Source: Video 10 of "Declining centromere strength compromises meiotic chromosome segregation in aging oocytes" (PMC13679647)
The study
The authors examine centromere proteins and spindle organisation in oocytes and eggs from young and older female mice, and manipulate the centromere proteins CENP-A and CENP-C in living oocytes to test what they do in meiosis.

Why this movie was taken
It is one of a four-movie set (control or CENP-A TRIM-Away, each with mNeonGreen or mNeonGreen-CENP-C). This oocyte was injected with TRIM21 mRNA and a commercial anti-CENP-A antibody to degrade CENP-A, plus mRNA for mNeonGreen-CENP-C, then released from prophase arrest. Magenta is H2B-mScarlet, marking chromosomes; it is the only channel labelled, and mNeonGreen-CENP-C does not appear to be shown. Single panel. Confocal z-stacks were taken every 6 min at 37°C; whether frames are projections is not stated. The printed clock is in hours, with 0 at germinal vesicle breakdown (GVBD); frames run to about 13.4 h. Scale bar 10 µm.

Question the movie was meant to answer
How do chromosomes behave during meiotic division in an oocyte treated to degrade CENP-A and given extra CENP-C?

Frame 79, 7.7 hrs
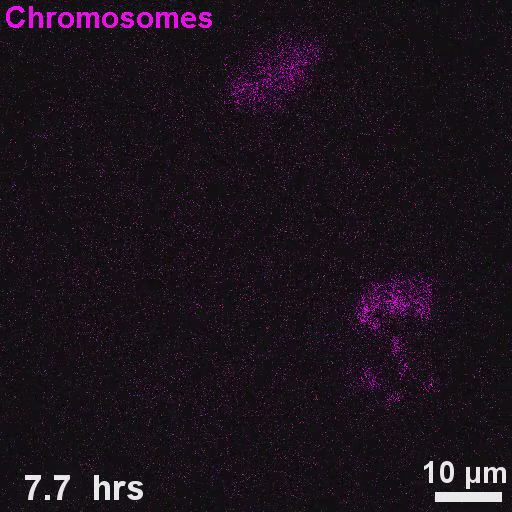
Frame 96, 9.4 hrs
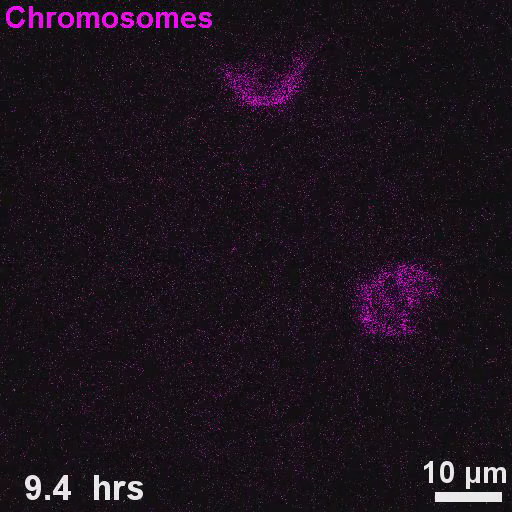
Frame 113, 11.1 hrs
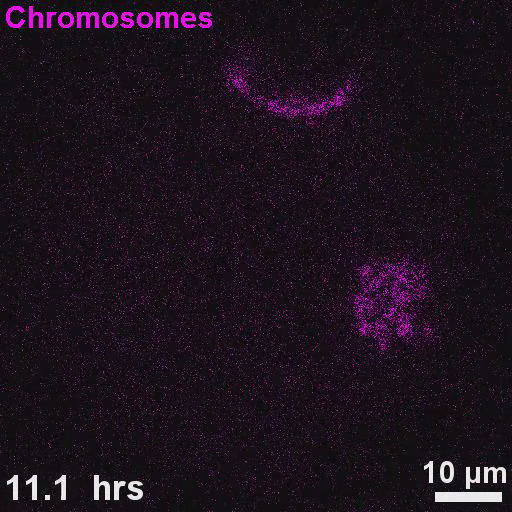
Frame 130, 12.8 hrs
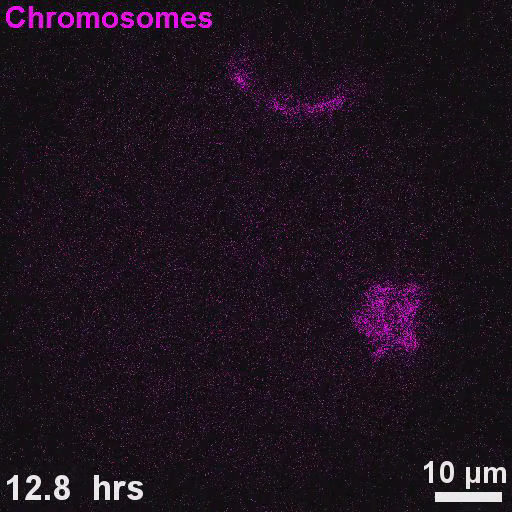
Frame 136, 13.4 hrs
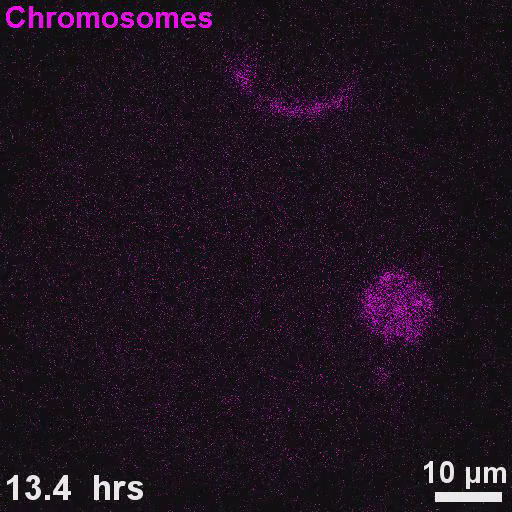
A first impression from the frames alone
Polar body chromatin opens from a compact clump into a smooth 20 µm curved sheet, then holds that shape for over 3 h. Seen: the clump is compact at 8.7 h, V-shaped at 9.1 h, a 14 µm cup at 9.4 h and a thin arc about 20 µm across by 9.7-9.9 h. It then stays nearly fixed to 13.4 h, with one end knob partly separating and the signal dimming. The arc is convex toward the egg. Known: polar body chromatin often condenses, forms a nucleus or fragments, and apoptotic chromatin can marginate into crescents beneath a nuclear envelope. Inference: a compartment swelling inside the polar body, such as a vacuole or a pseudo-nucleus, may have pressed the chromatin against a boundary. Apoptotic margination, or chromatin coating the cortex next to the egg, could give the same shape. The rapid opening followed by arrest suggests that expansion met a limit, probably the polar body's own size. The notes do not explain it.

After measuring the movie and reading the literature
Polar body chromosomes spread into a curved sheet
In one mouse egg, the chromosomes discarded into the small polar body changed within under an hour from a clump into a thin arc about 21 µm across that then stayed put for over three hours; one of three control eggs shows a related but thicker curved sheet, so neither the cause nor any link to the treatment is established.

The tests that would explain this finding, a 3D view, a membrane or envelope label, a death marker and counts per condition, could not be run. What follows is one well-measured cell and six movies in all.

When a mouse oocyte completes meiosis I it discards half its chromosomes into a polar body, which usually degenerates. In Video 10 the discarded mass is about 13-14 µm long until 9.3 h, becomes a V and then a cup, and lengthens from 15 to 21 µm between frames 96 and 98. From frame 100 it is a band roughly 2 µm thick on a circle of radius 10.5 µm. It then barely changes to 13.4 h: correlation 0.89-0.99, shift under 0.8 µm. The observation is confirmed.

Several measurements temper it. The mass was already 17 µm long at 7.5 h, before the clump, and the polar body moves during the opening; area grows only 84 to 111 µm² while summed signal rises 18%. Turning of a plate or bowl into edge view could therefore contribute. The later fall in polar body to egg ratio, 0.75 to 0.47, is mostly the egg brightening; the absolute fall is 23% from the peak. The end knob is set off from the first arc frames without deepening.

The strict arc appears in none of five other movies. A looser form, a curved sheet 18-20 µm long lasting hours, is in one of three controls, Video 3. It is thicker, faces outward, forms soon after anaphase, carries microtubules, and flattens from radius 9 to 20 µm. Control Video 7 is hollow-looking, control Video 8 compact, and the two other CENP-A TRIM-Away movies lack an arc. Thus a spread, curved mass does not require CENP-A loss, but one strict arc in three treated oocytes against none in three controls cannot exclude a treatment effect.

I favour ordinary settling of chromatin along a polar-body-sized boundary, at about 45%. This is inference: no boundary was resolved. Swelling or apoptotic margination also fits, but haze inside the arc equals egg cytoplasm (28.07 against 28.18), and egg haze could hide a cavity.

The paper's text follows alignment, lagging and timing in meiosis I; its stills for this experiment reach 6.6 h by caption, and the passages read do not mention polar-body chromatin. Its figures could not be opened. Ten title-and-abstract searches found no match; the nearest paper opened, PMC3179692, concerns polar-body extrusion. I rate this a real, single-cell curiosity of unknown cause.

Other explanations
1. Degenerating PB: swelling or apoptotic margination pushes chromatin to an edge, about 27%. For: late onset, smooth outline without separate chromosomes, modest dimming. Against: absolute dimming is only 23% from the peak; control Video 8's compact PB also dims by eye (not measured); no fragmentation in 3.7 h; no death marker. Haze inside the concavity (28.07) equals egg cytoplasm (28.18): no vacuole seen, but the egg appears to lie under the arc and could hide one.
2. Rotation of an already spread plate or bowl into edge view, about 18%. For: the mass was 17 µm before the 'clump' phase; the PB moves during opening (y66,x254 at frame 89 to y102,x287 at frame 99); projected area grows only 84 -> 111 µm² and summed signal rises 18% as length goes 13.8 -> 22.1 µm. Against: a V-to-cup series; extent exceeds the earlier 17 µm. Undecided without z.
3. CENP-A removal and/or extra CENP-C causes it, about 9%. For: the strict arc was seen in 1 of 3 TRIM-Away and 0 of 3 controls. Against: 2 TRIM-Away movies lack it, and a looser form is in a control. Six single oocytes cannot exclude an effect.
4. Display or section artefact, about 1%: signal kept through opening, shape stable over 36 frames.

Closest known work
Nearest paper opened: PMC3179692 (keyword passages only). Its abstract calls PBs 'designed for apoptosis' and treats forces of extrusion in mouse eggs; same cell, but no chromatin arc in the passages returned. PMC13679647 (opened, source): contains the movie; no mention of PB chromatin shape found. PMC3690527 (not opened): cortical polarity and PB protrusion. PMC9485224 (not opened): chromatin separated by nuclear envelopes in fly cells; distant. Left as new: only the description of a late, thin, persistent PB chromatin arc in one oocyte. Ten searches gave no match, but they cover titles/abstracts of open papers, so older work on PB degeneration may have been missed.

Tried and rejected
First segmentation picked up the text label, second jumped to the egg chromosomes; a check replaced both. No PB or vacuole outline was resolvable in averaged haze; blurred arc light dominates the concavity. The egg-circle fit was unstable (73 µm in a check, 65 µm). The circle fit in frames 96-97 gave R 5.2 µm on a mass that was not yet an arc, so it is not used. Progressive knob separation not supported. Automatic PB tracking in Videos 4 and 9 is unreliable late on; those were judged by eye. PB dimming in Video 8 was judged by eye only. My earlier draft leaned on the PB/egg ratio as fading; the absolute fall is much smaller.

